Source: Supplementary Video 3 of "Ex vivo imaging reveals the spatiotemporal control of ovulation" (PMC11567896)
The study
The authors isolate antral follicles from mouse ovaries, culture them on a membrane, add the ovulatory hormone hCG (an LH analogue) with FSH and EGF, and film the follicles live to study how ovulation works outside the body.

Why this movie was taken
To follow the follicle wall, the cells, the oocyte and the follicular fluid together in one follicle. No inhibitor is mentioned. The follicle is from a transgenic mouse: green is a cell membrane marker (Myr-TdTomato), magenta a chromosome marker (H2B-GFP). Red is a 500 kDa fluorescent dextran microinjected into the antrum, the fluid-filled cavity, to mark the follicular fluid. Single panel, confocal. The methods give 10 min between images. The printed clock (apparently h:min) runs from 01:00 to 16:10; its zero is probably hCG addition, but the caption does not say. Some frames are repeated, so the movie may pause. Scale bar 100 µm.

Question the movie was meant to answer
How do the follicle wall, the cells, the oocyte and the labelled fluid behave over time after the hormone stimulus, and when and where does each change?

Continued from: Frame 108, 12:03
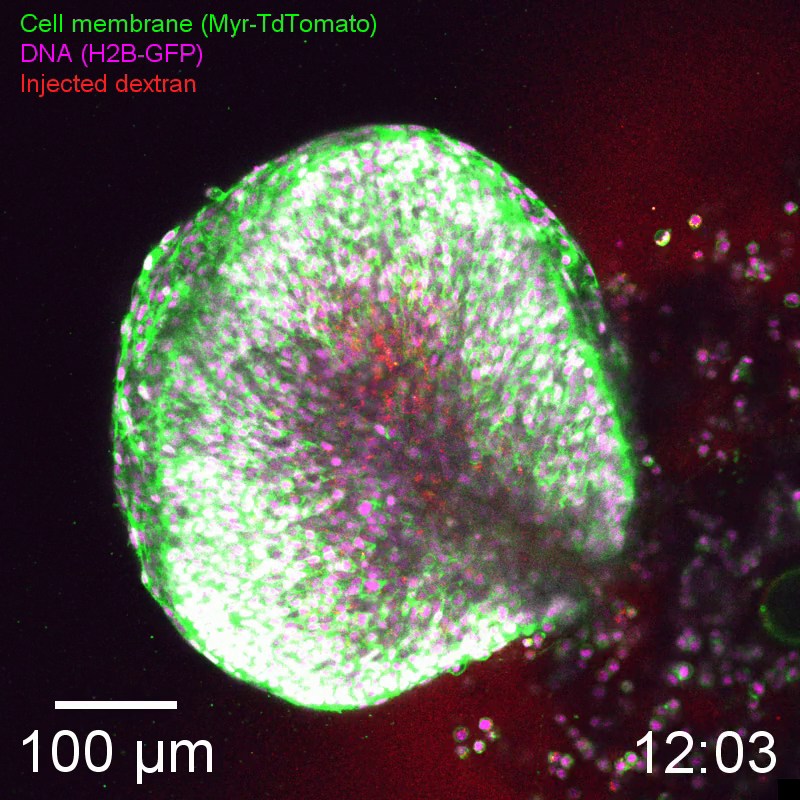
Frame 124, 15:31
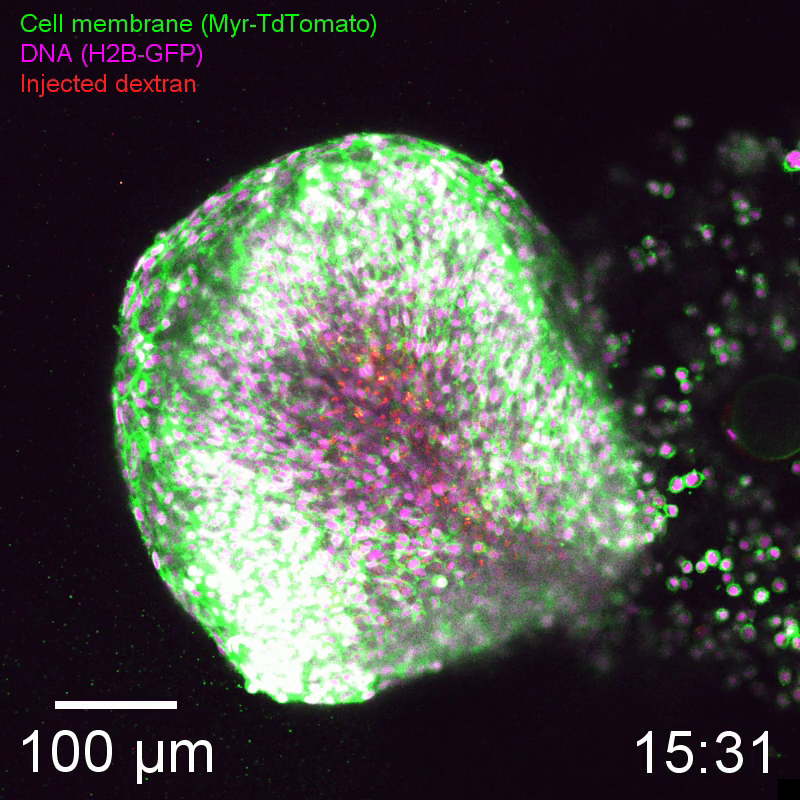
The follicle has passed from expulsion to slow remodelling of the ruptured shell. Over three and a half hours it loses only about 2–3% in length, so rapid contraction has ended, and it does not refill. The throat closes as a clear channel by about 13:47, filled by granulosa cells. One lip then pushes outward about 20 µm, with rounded granulosa at its tip, while the other blurs, so the wound is probably everting and tilting out of plane. Sealing is therefore unproven.

The dextran plume fades by about 13:08 without visible replacement, indicating that the free fluid is spent. Bright dextran spots remain among inner granulosa cells, further supporting uptake or trapping.

The egg, about 70 µm wide, drifts roughly 150 µm sideways but stays near the follicle. Its chromosomes come into view between about 12:55 and 13:47 as a compact, lobed H2B-GFP mass roughly 10 µm across inside the egg near its surface, with no nuclear outline. A dextran crescent lies outside its membrane, probably in the perivitelline space. At 14:00 to 14:13 a second H2B-GFP mass appears beside the fading first one, where the egg's membrane is indented, and by 15:31 it is a small bar just outside the membrane. Chromosomes plus a first polar body would fit, suggesting meiosis I is complete.

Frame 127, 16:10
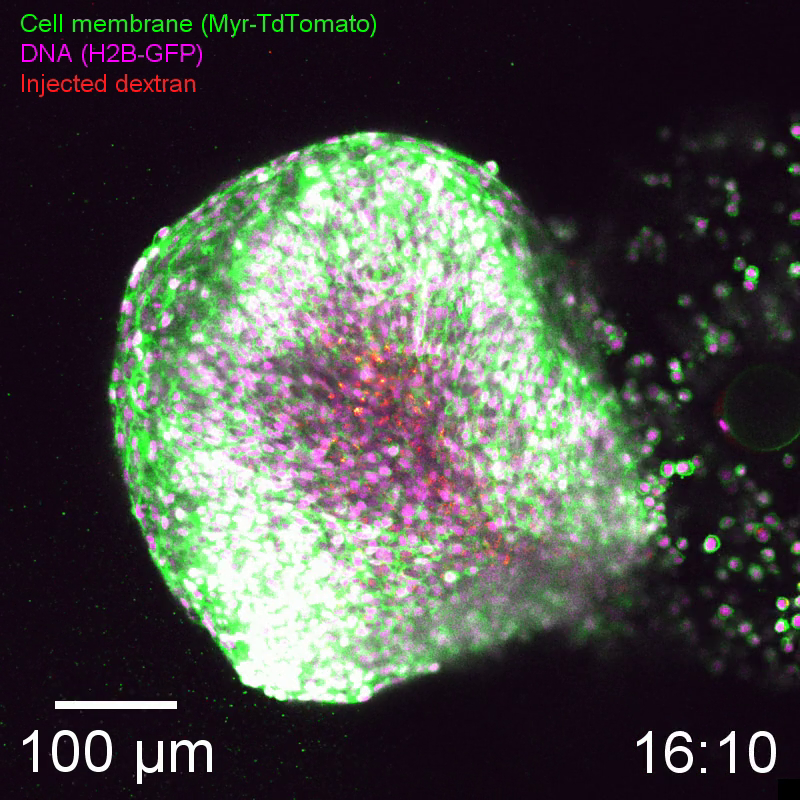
The ruptured follicle is nearly static: its length does not change, so wall contraction appears finished. It does not refill, and dextran-rich spots still sit among the inner granulosa, indicating lasting uptake or trapping. Rounded granulosa cells crowd the everted lip; the other lip stays blurred, so lasting closure remains unproven.

The egg and several scattered cells shift together by roughly 10–12 µm along similar paths, more than the follicle does. A shared hyaluronan matrix could couple them, though slow flow could carry them equally.

The marginal H2B-GFP mass moves with the egg as a compact bar, about 12 µm long and parallel to its surface, so it belongs to the egg rather than to a passing cell. It sits 3–4 µm outside the line of the egg's membrane, carries Myr-TdTomato signal, and interrupts the dextran crescent in the space around the egg. This favours DNA of a first polar body squeezed between egg and zona, with the egg's own chromosomes now out of plane. A metaphase II plate in a bulge of the egg surface is a less likely alternative. If it is a polar body, the egg has completed meiosis I; without a spindle marker this remains unconfirmed.

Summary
Ovulation couples fluid uptake, thecal contraction and local wall failure around an oocyte embedded in cumulus. In vivo, LH starts this through theca and mural granulosa, and EGF-like signals relay it to the cumulus.

Here, the sealed follicle expands from about 490 to 530 µm between 01:00 and 04:54, probably by water entry partly driven by hyaluronan, then creeps to a peak near 537 µm around 07:00. In cultured mouse follicles, expansion and the early pressure rise are hyaluronan-dependent (PMC12744267). From about 07:30 the wall draws inward, fastest around 09:27, reaching roughly 470 µm by 10:19 to 10:32; contractile outer theca is the likely motor. From about 10:06 one arc of the wall thins. Dextran first leaks there at 11:11, cells are out by 11:37, and the egg is outside by 11:50 among widely spaced cells, probably in hyaluronan gel. Contraction and recoil shrink the follicle further as it empties. By 12:03 the antrum is collapsing, and by about 13:47 granulosa fills the throat. The shell is nearly static at 16:10, with lasting closure unproven.

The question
The movie answers this partly. When and where the wall and fluid change is clear: overall expansion (mostly 01:00 to 03:50, with a plateau to 07:30), overall contraction without a visible leak (07:30 to 10:32), one-sided thinning (from about 10:06), then leak, rupture and egg release within about 40 minutes (11:11 to 11:50). Granulosa becomes more tightly packed during contraction and thickens opposite the exit.

The oocyte's course is incomplete: from about 06:40 it is only a blurred central dimness, lost by 10:19, and it is recognisable again only around 11:24 to 11:37. Cumulus expansion and meiotic resumption therefore cannot be timed. After release, a lobed chromosome mass inside the egg and a separate bar at its margin, probably a first polar body, suggest that meiosis I is complete. One plane makes volumes approximate and leaves early dextran dimming ambiguous. Hyaluronan, proteolysis and contractile force are inferred; one follicle without inhibitors cannot establish cause.

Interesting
First, the section shrinks for about three hours before dextran appears outside. If isotropic, about a third of the volume is lost, so the wall may pass water but retain large molecules. Yet the dextran in the core brightens by only about 5%, far less than such a loss should concentrate it, so out-of-plane lengthening or optical loss may contribute. Another study of cultured mouse follicles reports contraction only after rupture (PMC12744267), so the order here deserves checking. Moderately sure of the shrinkage, unsure of the volume. Test with 3D volumes and co-injected small and large dextrans.

Second, rupture occurs at a single arc, separate from the early bulge, although no ovarian surface surrounds the follicle. That arc is already thinner (about 70–80 µm, against 110–130 µm opposite) by 09:27, well before any leak. In cultured mouse follicles, differences between ruptured and unruptured sides arise within the follicle itself (PMC11500180). The site may be set by local theca gaps, proteolysis, cell death or oocyte position. The location and early thinness are clear, the cause speculative. Test by rotating follicles, mapping actomyosin and protease activity, and cutting the theca locally with a laser.

Third, dextran-rich spots brighten among inner granulosa cells by 10:32 and remain at 16:10, after free fluid has gone. Granulosa may endocytose follicular fluid as it begins luteinizing, or matrix may trap it. Persistence is fairly certain, uptake only probable. Test with lysosomal markers, endocytosis inhibitors and hyaluronidase.

